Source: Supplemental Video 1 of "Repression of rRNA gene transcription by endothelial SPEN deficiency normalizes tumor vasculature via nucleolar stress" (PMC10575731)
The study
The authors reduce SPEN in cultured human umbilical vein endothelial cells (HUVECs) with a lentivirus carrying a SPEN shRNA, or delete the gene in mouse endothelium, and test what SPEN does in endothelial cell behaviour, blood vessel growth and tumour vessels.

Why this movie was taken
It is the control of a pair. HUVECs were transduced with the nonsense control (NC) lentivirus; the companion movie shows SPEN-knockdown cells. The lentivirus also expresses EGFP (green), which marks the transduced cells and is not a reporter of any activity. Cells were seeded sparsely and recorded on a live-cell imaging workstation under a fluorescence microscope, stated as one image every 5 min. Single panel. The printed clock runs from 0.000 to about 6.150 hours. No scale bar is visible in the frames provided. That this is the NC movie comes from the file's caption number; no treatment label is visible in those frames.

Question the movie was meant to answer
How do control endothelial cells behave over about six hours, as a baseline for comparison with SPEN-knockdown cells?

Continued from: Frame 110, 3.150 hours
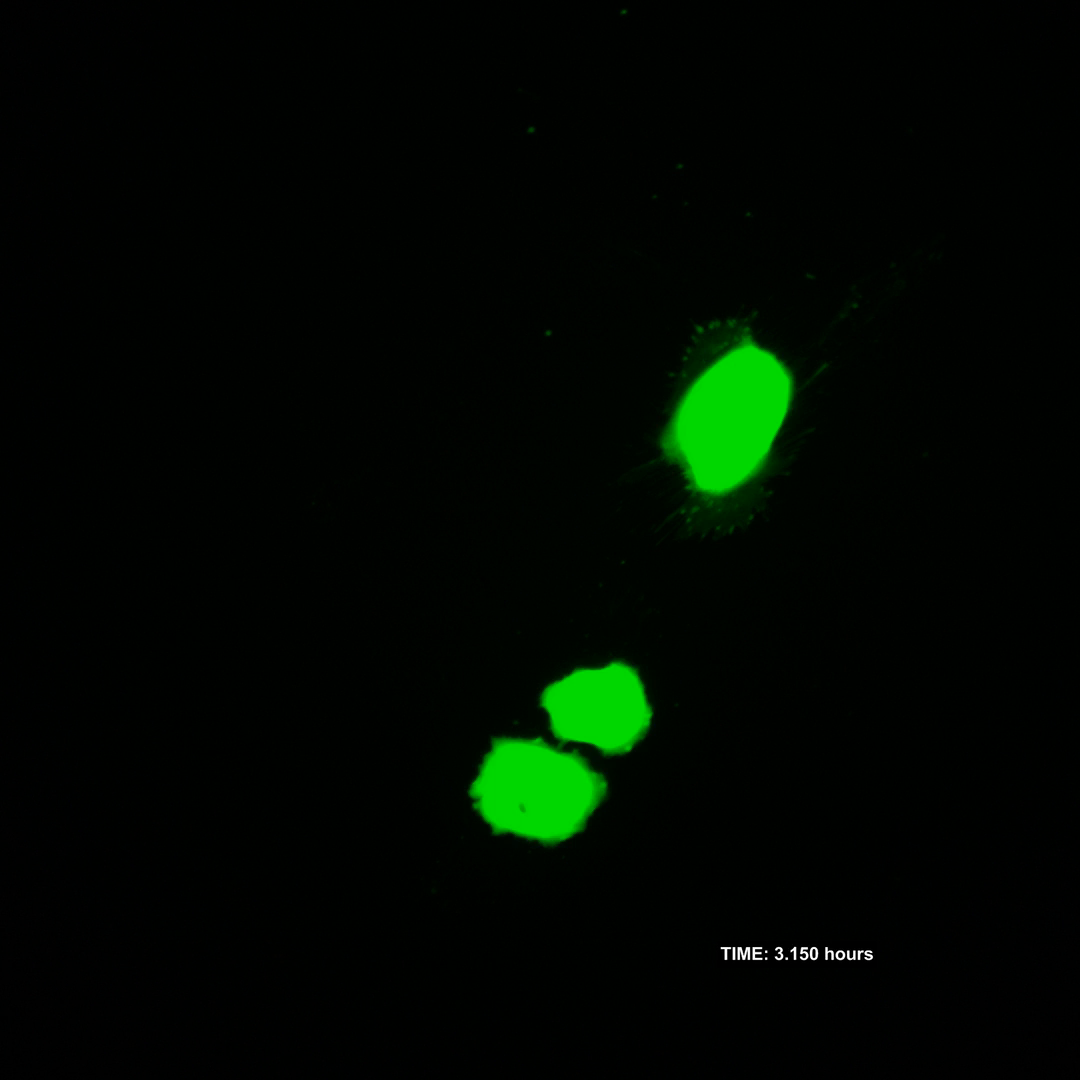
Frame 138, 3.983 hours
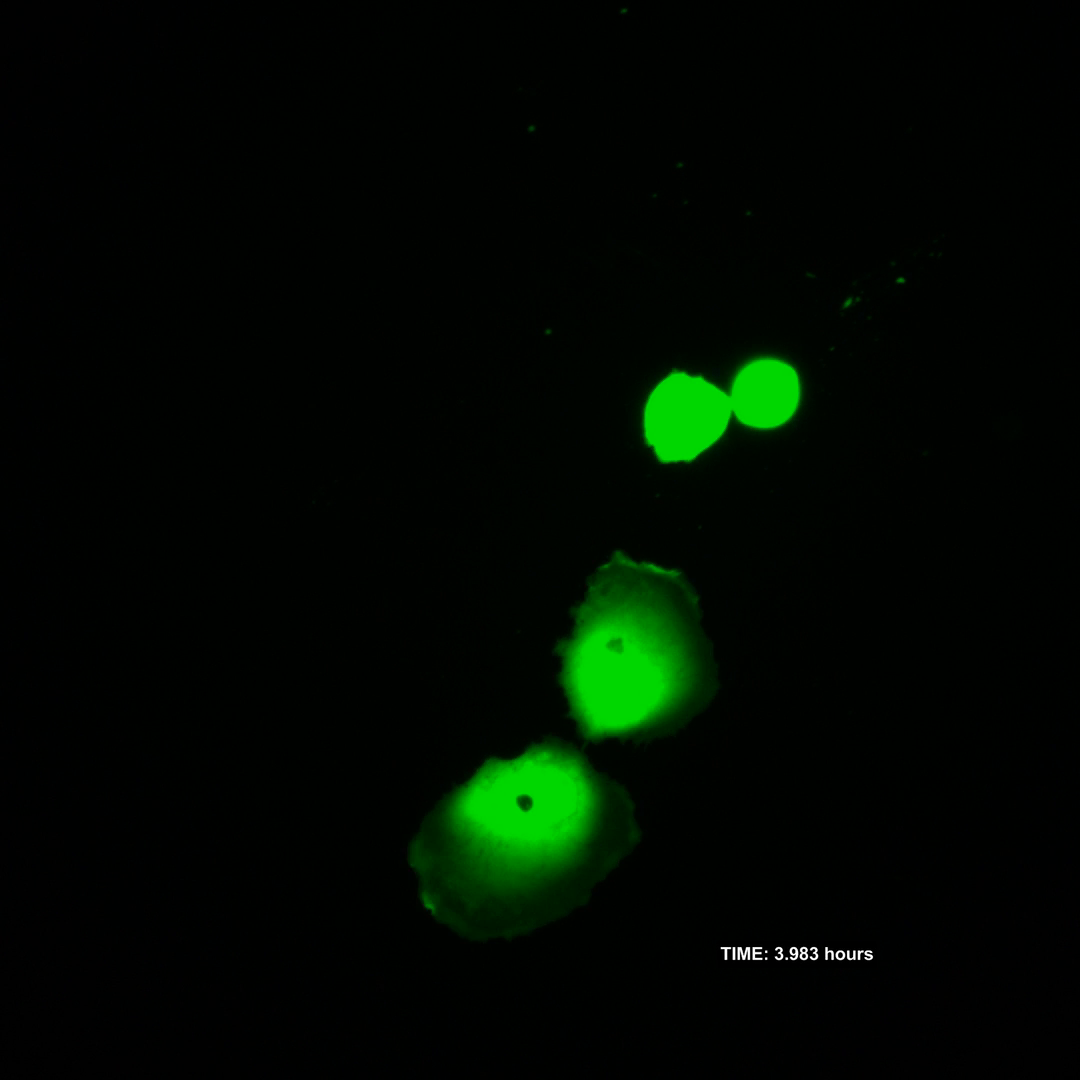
The upper cell divides too, so its rounding was mitotic and not contractile collapse. It is spherical by 3.400 hours, and its retraction fibres break into faint remnants by 3.566. It stays round through 3.733, then furrows by 3.816, presumably as RhoA drives an actomyosin ring. At 3.983 the daughters meet only at a narrow neck. One is already angular, probably re-adhering, while its sister stays round; their different areas need not mean unequal volumes. The division axis lies well off the earlier ovoid's long axis, so fibre guidance gets less support here. From the first all-round withdrawal to the furrow took roughly 45–50 minutes in both mothers.

The first pair of daughters re-spreads, each extending its broadest lamella away from its sister while its thick body stays near the cleft. In other cells, daughters pull on the bridge as they spread apart, which thins it, although in HeLa cells sustained tension delays its final cut (PMC9730121). Abscission remains unresolved. The lower daughter's EGFP-excluding pocket lies where the rounded mother had left small specks on the substrate, so it is probably a gap over something stuck there; the upper daughter's fainter pocket could be a vacuole.

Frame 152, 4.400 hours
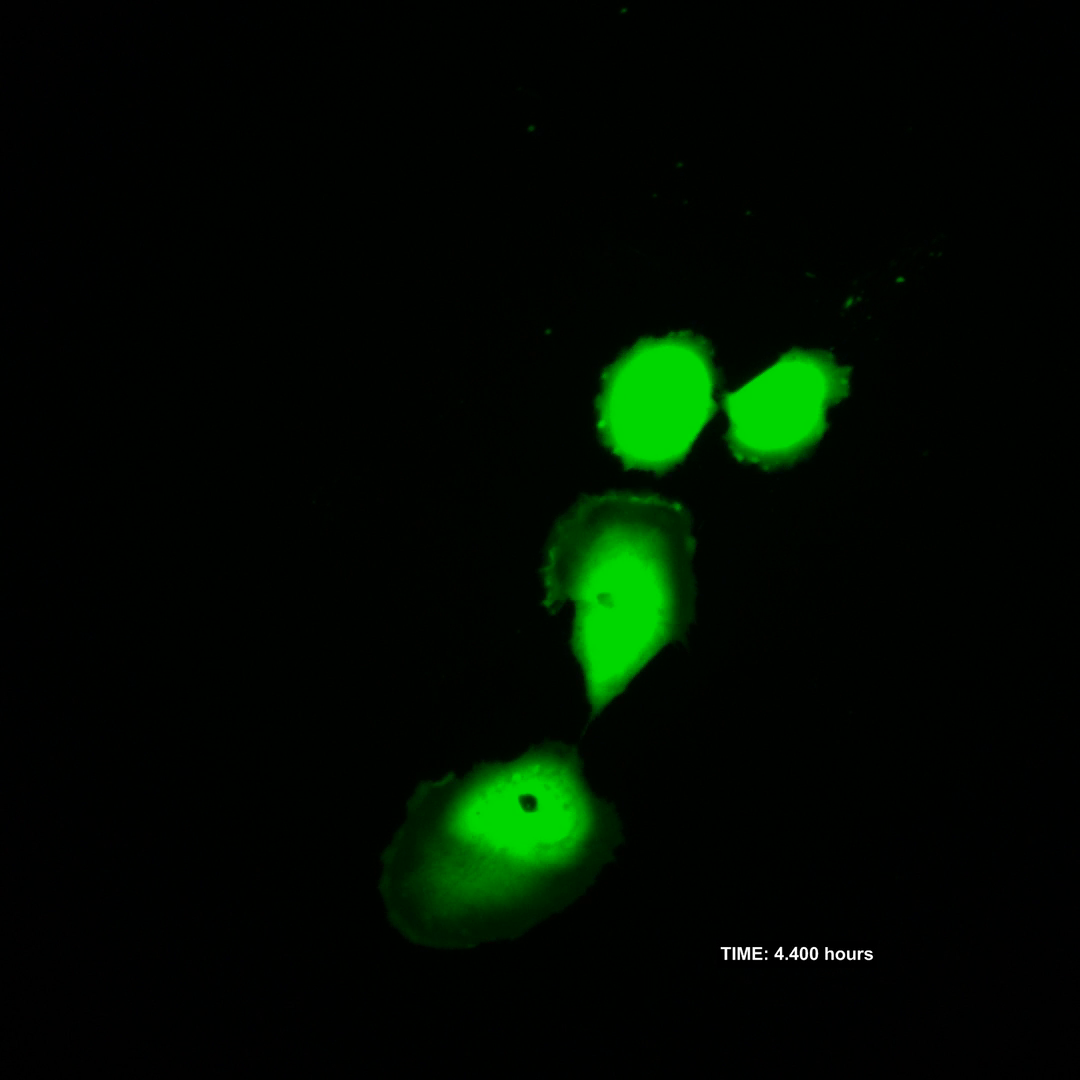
The first pair of daughters moves from spreading to directed migration, and the upper one leads. Its broad, ruffled front advances steadily away from its sister, probably through Rac- and Arp2/3-driven actin assembly. One rear flank straightens by 4.150 hours as the back narrows to a taper, suggesting myosin contraction, and the thick body follows the front. Unlike the mother's competing lobes, this front persists, although a side lobe grows from it after 4.150. A fine strand still links the tail to the lower sister where the furrow closed, and it lengthens and fades as the leader pulls away; it is probably the midbody bridge, though a retraction fibre is possible. The lower daughter extends lamella the opposite way, but its body barely moves. The upper daughter's dark pocket travels with its body, supporting an internal vacuole.

The second pair re-adheres: the round sister turns angular by 4.066, and both grow fringed lamellae by 4.316, about half an hour after furrowing. Between 4.233 and 4.400 clefts deepen on either side of their neck, which thins to a short bridge but does not part. The approaching front nears this pair without visible contact or recoil.

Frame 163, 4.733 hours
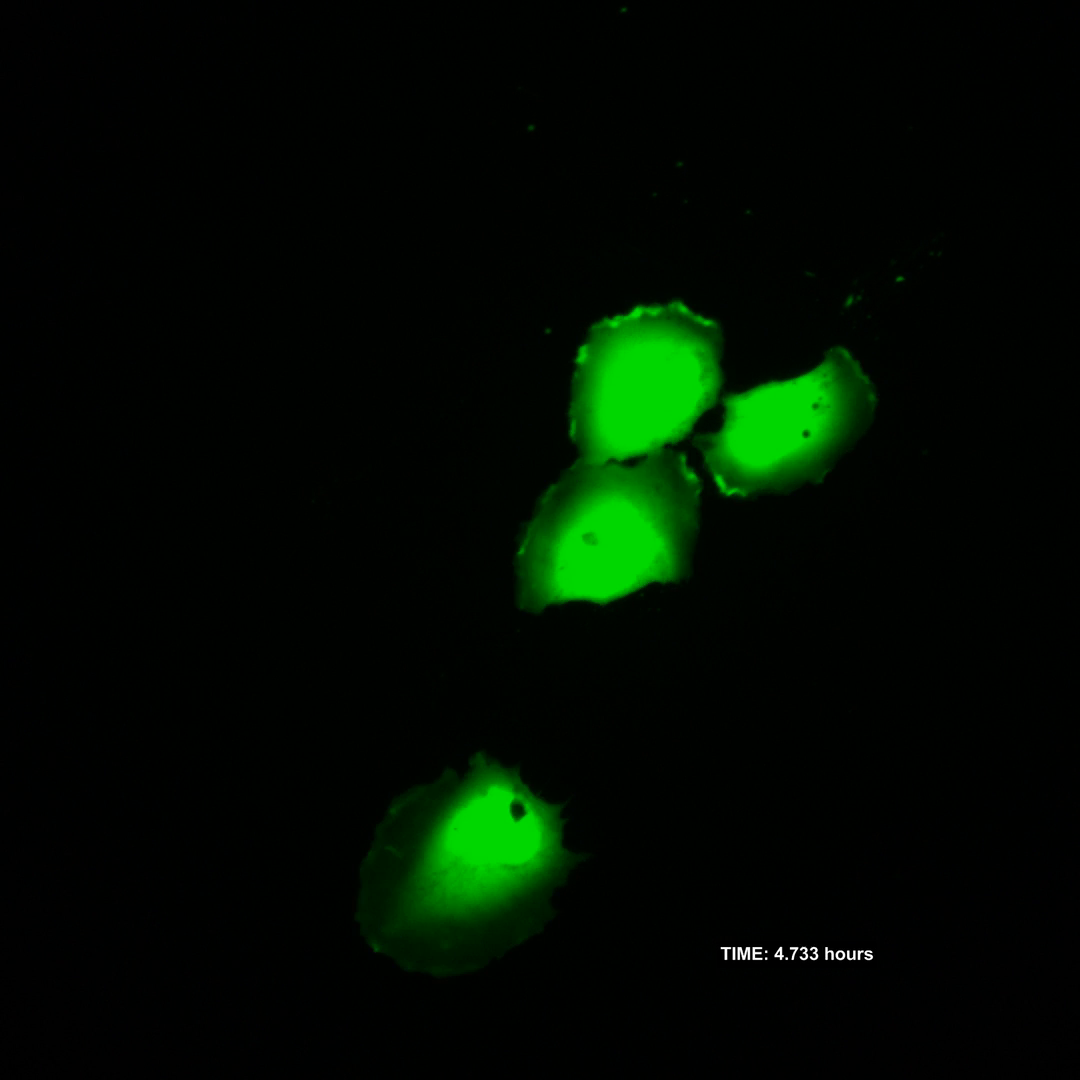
The leading daughter of the first pair meets a daughter of the second, the first clear cell–cell contact here. Its front touches by 4.483 hours and the contact widens through 4.650, while ruffles fade there but persist on free margins. The touched cell ruffles most on its far side. This fits contact inhibition of protrusion, although that cell was already spreading. Endothelial cells commonly join through VE-cadherin, but no junction is labelled and overlap is possible. Gaps open along the contact by 4.733, so it is at least partly unstable, perhaps under myosin tension.

The strand to the leader's sister snaps by 4.483, in the same step that the leader's tail releases, and leaves a short stub on the sister. This is about 90 minutes after the furrow, so it was probably the midbody bridge being cut, but a retraction fibre could break the same way. The leader's rear draws up into a broad edge as the front slows. Its sister now begins to travel the opposite way, its near flank retracting to spikes as the far lamella advances. The second pair's smaller-looking daughter extends lamella away from its sibling, to which a fine bridge still joins it, and small dark pockets, possibly vacuoles, show as it flattens.

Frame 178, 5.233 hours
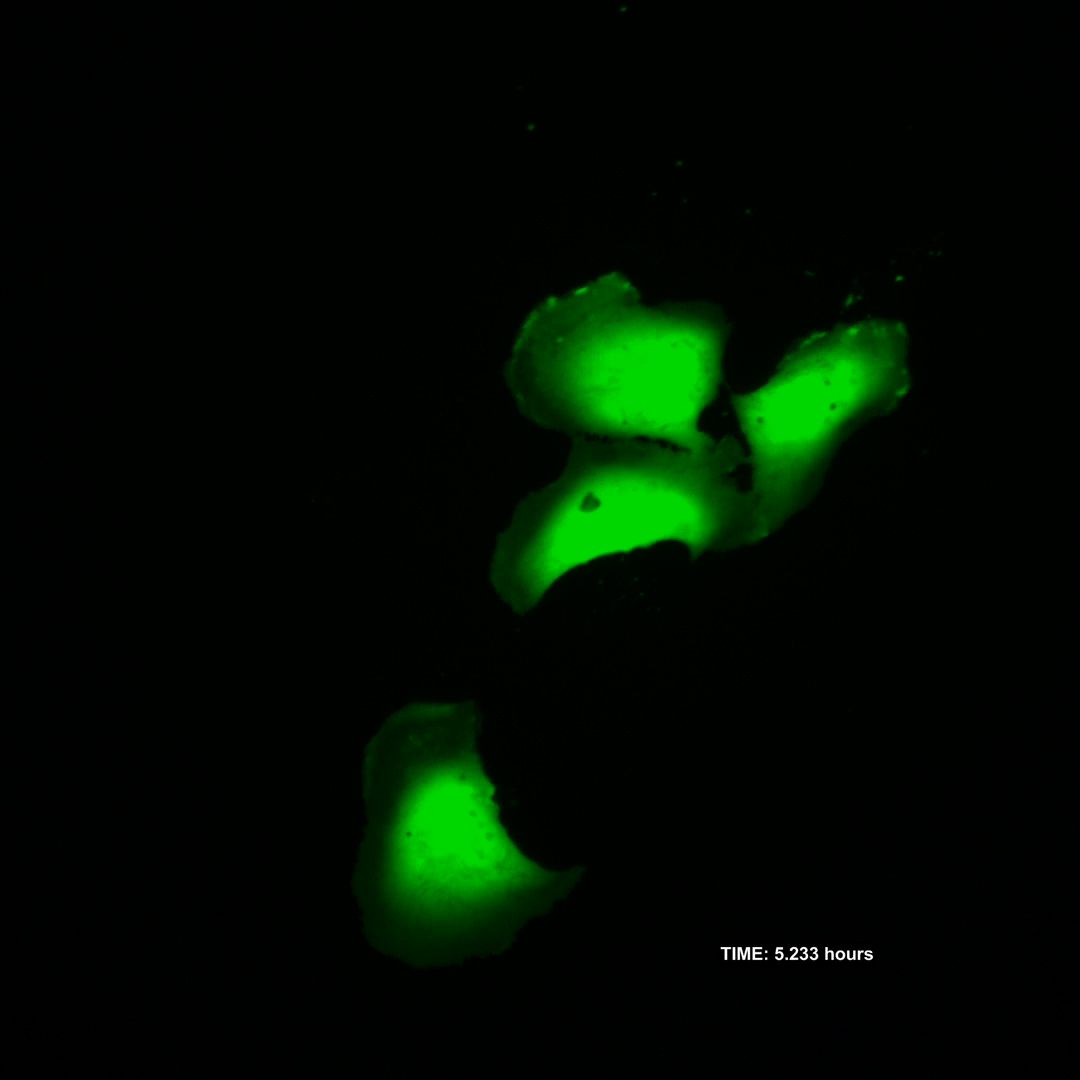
The three clustered daughters build a second contact and then strain against it. The former leader's ruffled flank and the advancing lower lobe of the second pair's smaller daughter meet by 4.816 hours, and both lamellae extend along the shared margin through 5.066, enclosing a cell-free gap. Ruffles fade at the meeting edges but persist on outer ones, strengthening the case for contact inhibition, in which Rac-driven protrusion is redirected outward: both touched siblings extend lamellae away from the cluster. By 5.233 holes split the new contact and the first one shows a dark cleft, so neither has sealed; unlabelled VE-cadherin adhesion or simple overlap remain possible. The leader slows and lengthens, its deepening concave rear suggesting myosin tension between two anchored corners.

The isolated sister does not keep travelling away. From about 4.900 it grows a lamella on its upper side, while its near flank retracts into a concave edge. Its dark pocket had stayed over one spot on the substrate through 4.650; when the retracting edge reaches it, it opens as a notch by 4.983, and by 5.233 specks lie bare just outside the cell. It was therefore most likely a gap around an adherent particle, not a vacuole, whereas the leader's pocket travels with its body.

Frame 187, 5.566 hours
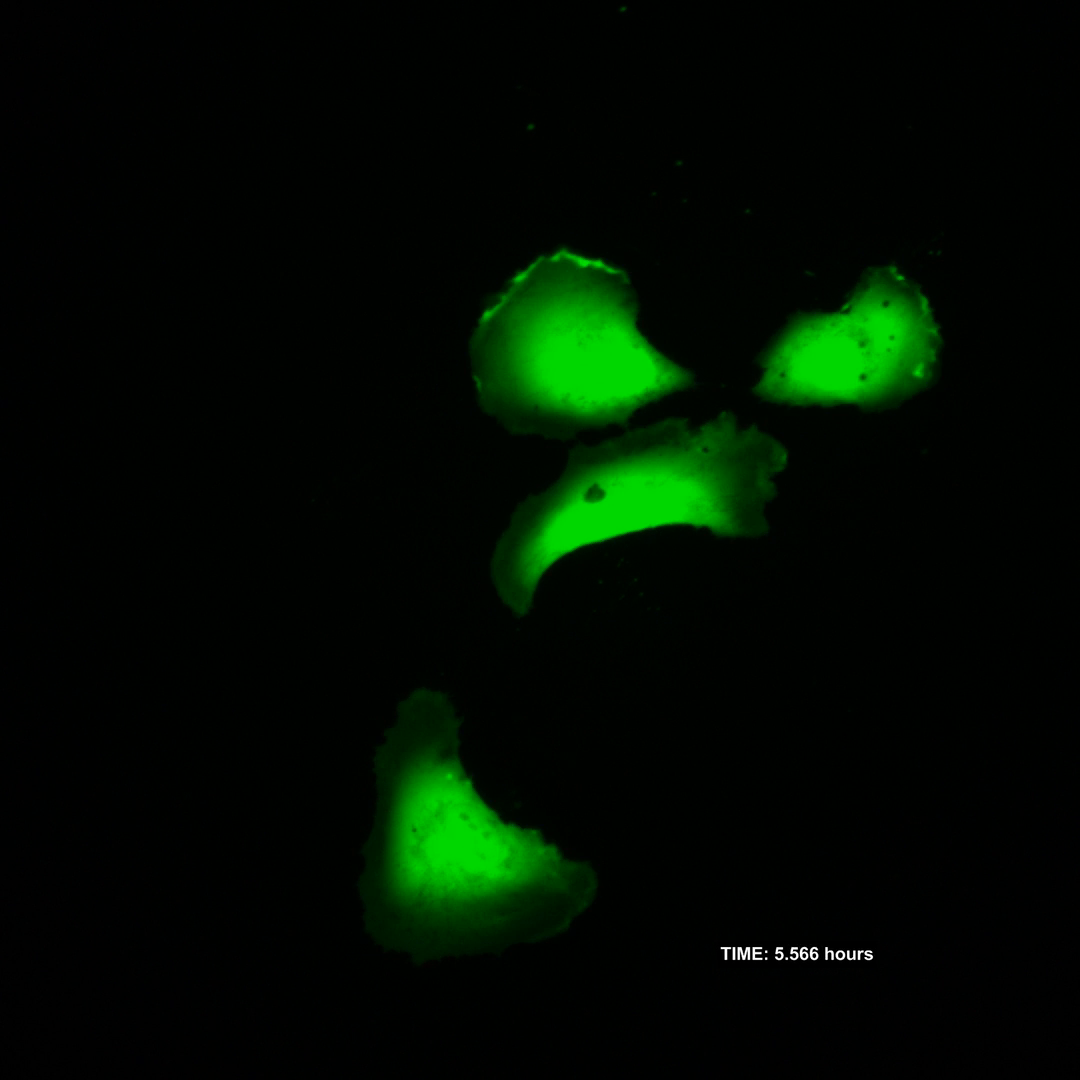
The cluster loosens within about twenty minutes, one cell leaving and another hanging on by strands, so neither contact matured into a continuous junction. The smaller daughter of the second pair detaches first, about half an hour after touching: a cleft runs along its contact by 5.316 hours, its attached lamella shrinks to a short tail by 5.400, and that tail is absorbed by 5.483. Its sibling peels away from the former leader more slowly, and thin strands still cross their gap at 5.566. Both siblings ruffle on their outer edges as their bodies shift away, which fits contact inhibition of locomotion: outward Rac-driven protrusion and myosin contraction probably overcame weak adhesion. The former leader responds differently, spreading a ragged lamella into the vacated ground, so separation owes more to the siblings' withdrawal.

A fine strand joins the siblings' facing tips, which sharpen as they part. It continues from the cleavage neck, stretches as a beaded thread by 5.483, and by 5.566 only a remnant is left on the larger sibling. It is probably the midbody bridge, breaking about 100 minutes after the furrow, though the bead is unlabelled.

The isolated sister turns again, narrowing its upper lamella while its pointed corner re-spreads into a broad lobe.

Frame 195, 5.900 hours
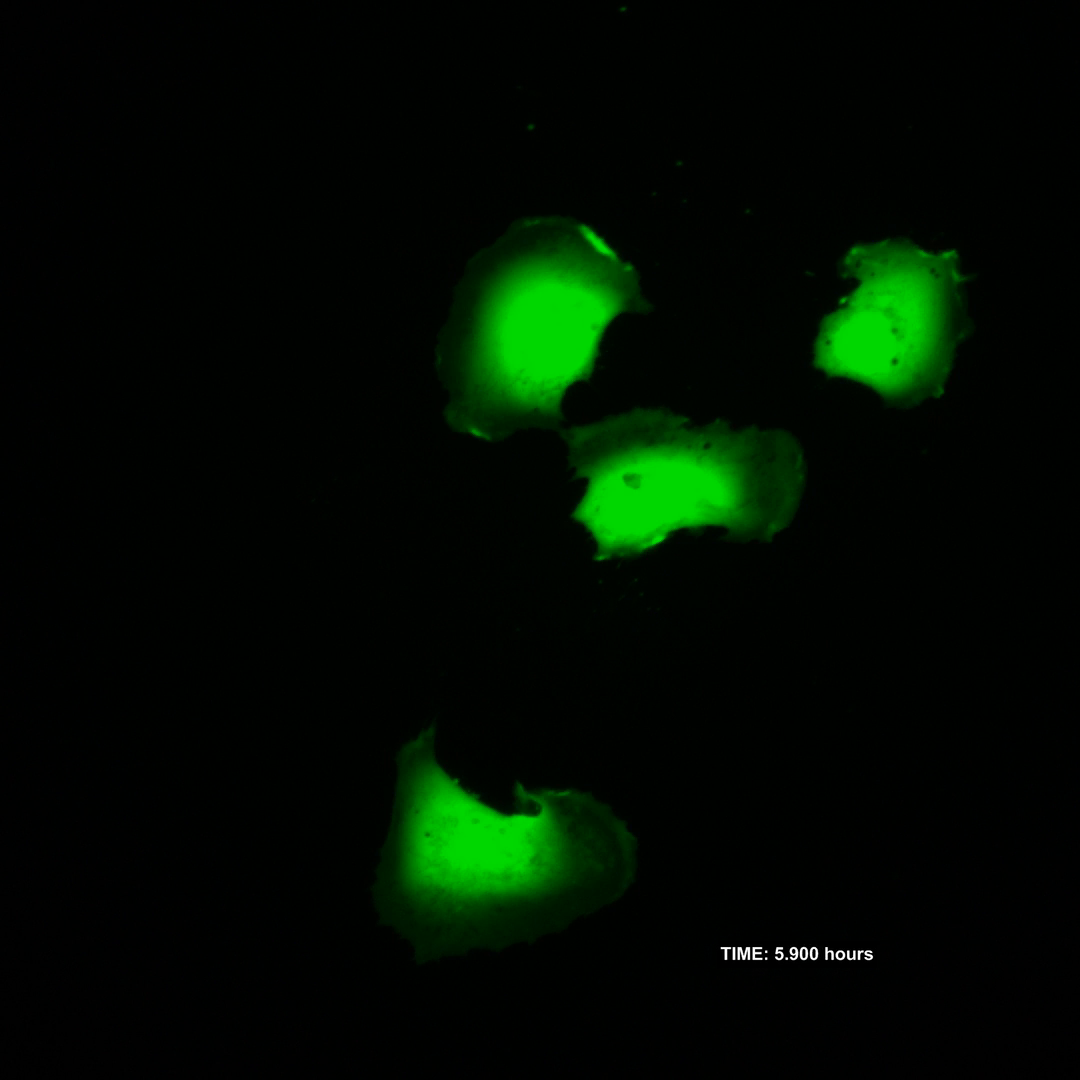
The separated siblings become single-fronted migrating cells. In the larger one, the tip that faced its sister recoils within one imaging step, by 5.650 hours, as expected once the stretched bridge between them had parted. Its blunt rear then hollows into a concave arc between two corners, which suggests myosin tension, while a broad ruffled lamella leads outward. The smaller sibling pulls in its rear more gradually. No strand now spans their widening gap, so abscission is probably complete, though unproven.

The former leader reorients along its own axis. A smooth lamella spreads from the end opposite its long tail by 5.650, probably through Rac-driven actin assembly; the tail holds until 5.733, then collapses by 5.900, packing cytoplasm into the body as its arched rear turns spiky. It has never quite let go of the larger sibling: strands bridge their gap at 5.650, the two margins meet again at 5.733, and the link then shrinks to a narrow corner by 5.900.

The isolated sister commits to its new lobe while the upper lamella withers to a spike. Ruffling membrane reaches the specks on the substrate where its earlier pocket had been, and the advancing lobe leaves a deep notch there, as if an obstacle held the margin back.

